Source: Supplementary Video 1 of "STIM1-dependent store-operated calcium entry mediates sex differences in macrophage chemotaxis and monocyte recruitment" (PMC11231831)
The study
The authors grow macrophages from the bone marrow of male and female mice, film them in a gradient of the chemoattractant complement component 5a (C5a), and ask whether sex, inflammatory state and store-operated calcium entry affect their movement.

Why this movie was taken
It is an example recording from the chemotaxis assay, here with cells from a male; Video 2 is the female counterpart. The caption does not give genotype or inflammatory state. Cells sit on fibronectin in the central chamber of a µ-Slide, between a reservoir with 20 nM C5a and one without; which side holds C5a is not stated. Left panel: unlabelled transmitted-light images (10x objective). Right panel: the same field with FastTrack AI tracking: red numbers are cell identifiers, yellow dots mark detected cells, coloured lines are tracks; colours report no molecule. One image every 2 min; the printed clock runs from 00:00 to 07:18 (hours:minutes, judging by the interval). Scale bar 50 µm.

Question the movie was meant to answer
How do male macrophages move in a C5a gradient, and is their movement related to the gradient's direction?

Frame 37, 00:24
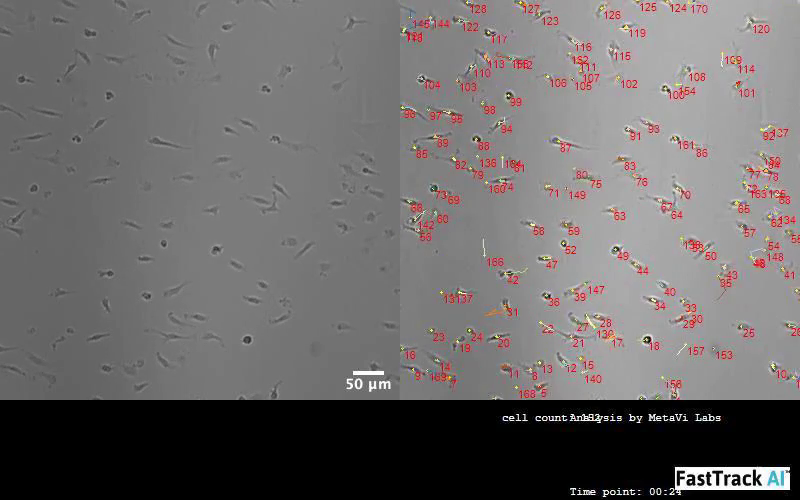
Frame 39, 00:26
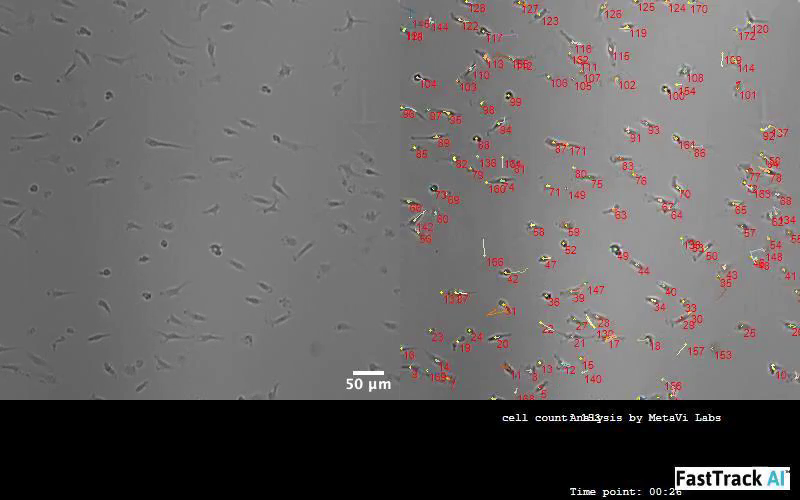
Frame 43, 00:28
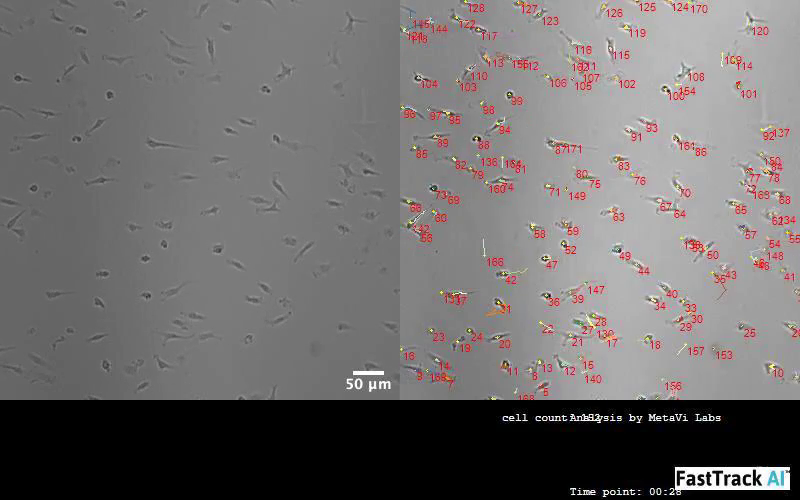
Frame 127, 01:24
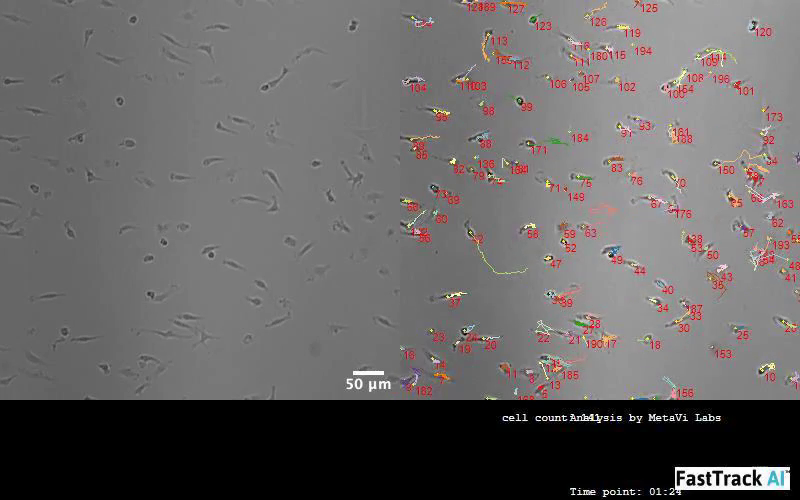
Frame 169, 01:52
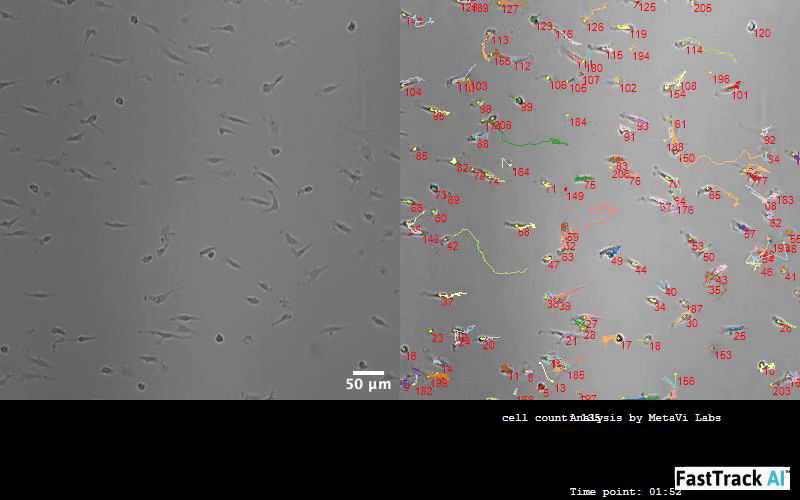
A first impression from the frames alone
The captor holding 49 stays local for hours, then makes its first long run as it leaves a pale remnant behind. Seen: 51 reaches round 49 by 00:24 and the pair stays near that spot. The dark body fades between 02:06 and 02:08. At 03:08-03:12 the spread cell moves off and leaves a pale remnant, then travels along the shared heading to 59. Inference: holding a corpse may suppress migration by using Rac and actin for the cup or by anchoring the cell, and letting go may restore chemotaxis. Loss of contrast and onset of the run are an hour apart, so abandoning the remnant matches the run better than rupture does. This is one case, and other cells began runs at a similar time without a captive.

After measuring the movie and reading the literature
Macrophage later drags a dark body while migrating
One macrophage that stayed put for hours beside a dark round body and then ran is no proof that holding a body stops migration, because most other cells also stayed put and this same cell soon moved off with a second dark body trailing it.

What cannot be tested comes first: nothing is labelled, so whether the dark bodies are dying cells, whether they were engulfed, and any Rac, actin or adhesion mechanism remain unknown.

A macrophage in a C5a gradient (51) meets a dark round body (49) by 00:24 and stays with it for hours. The body's contrast collapses in one 2-minute step at about 02:06 while neighbour 44 keeps its contrast. At 03:08-03:12 the cell detaches from a small pale fragment, which stays fixed to the end, and moves left to cell 59. The sequence is therefore real, in 1 of 1 event, without drift.

The proposed rule, that holding a body suppresses migration and letting go restores it, is not supported. Staying local needs no captive: 44 of 52 tracks stayed within 28 px over the first 188 min, and the holding pair was at the 75th percentile for displacement (n=67). Movement also rose before the fragment separated. The fragment may be tail or debris; the marker 224 there sat on empty background before the cell came.

The same cell then meets the first reader's own refutation criterion. At about 04:02 it contacts a second dark body, static for about an hour, and both move left with the body behind: 1.0 um/min net over 104 min, against 1.08 um/min in the free run. That the cell pulls it is inferred. This is one cell. Of four contacts examined, one gave a long tow, one (female) a slow 12 px tow, one the hold-and-run, and in one the cell stayed local for hours after its body vanished.

Evidence against my reading: the tow is uneven and partly reverses after 06:08; the run is rare for this field (2 of 80 tracks as long); and both 51 and 39 moved far only after losing their bodies. A pause during digestion would explain that, and towing an external body does not exclude it. I give it about 13%.

That pause is already published: wild-type zebrafish macrophages slow after phagocytosis and recover within 4 h (PMC4819607). Fly macrophages carrying corpses stay motile (PMC7612538), and contact with uncleared dying cells slows them (PMC6516643). The source paper's Figs 1, 4, 5 and 6 and its captions plot tracks and tail cycles, not body contact. I rate this an ordinary event.

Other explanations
1. Pause during uptake/digestion, then resumption (about 13%). For: 51's run begins 10-60 min after 49 loses contrast; cell 39 stays within about 25 px for some 3.5-4 h after losing sight of its body, then moves from x=132 to 94 between 05:52 and 07:12; the same pause and recovery within 4 h is published for zebrafish. Against: the holding pair was no stiller than the field; most free cells were local too. Towing an external body does not test this version, because the second body may never have been taken in. The stated form, that letting go of the remnant triggers the run, is weaker still: the run starts before separation.
2. Mechanical tether: 49 stuck to the substrate, the second body loose (about 8%). For: a fragment remains fixed. Against: 49 itself drifted from (212,249) to about (206,253); the second body was also static until contacted; the fragment's site is some 15 px from where 49 faded.
3. What the remnant is: the cell's own tail or debris (about 50%) or the captive's remains (about 50%). It appears at a retracting side process (frames 267-287) with nothing visible there before the cell arrived, but a pale disc lay beside the cell at 02:08-02:32. Cannot tell.
4. Focus, drift or tracker artefact making the fade or run (under 3%).

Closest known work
PMC4819607 (opened, passages), nearest: wild-type zebrafish macrophages become vacuolated after phagocytosis, slow down transiently and move again once morphology reverts, within 4 h; undigested cargo makes the stop permanent. Same: pause after a body, then movement. Differs: in vivo, random homeostatic movement, internalised cargo.
PMC7612538 (opened, passages): fly macrophages with labelled corpses stay highly motile; authors say arrest on encounter has been debated. Same: movement with a body. Differs: engulfed corpses, in vivo.
PMC6516643 (opened, passages): contact with uncleared apoptotic cells slows fly macrophages and impairs wound recruitment; discusses stalling and prioritisation.
PMC8060507 (abstract only): prioritising efferocytosis and wound cues in flies.
Left as new: only an unlabelled anecdote of one BMDM moving in a C5a gradient with an apparently external body behind it.

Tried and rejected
Drift (none in windows tested). Marker 224 as the captive: rejected. Holding pair stiller than the field: rejected. Shared run onset: none seen. Female body and cell 39 tracked after the first hand-in: the female body was moved only about 12 px, so it does not support brisk towing, and cell 39 fits a digestion pause as well as chance. Automatic tracks break or swap at contacts, so the population figures are context; FastTrack label 49 passes to the second dark body after about 04:06 and is not one cell.

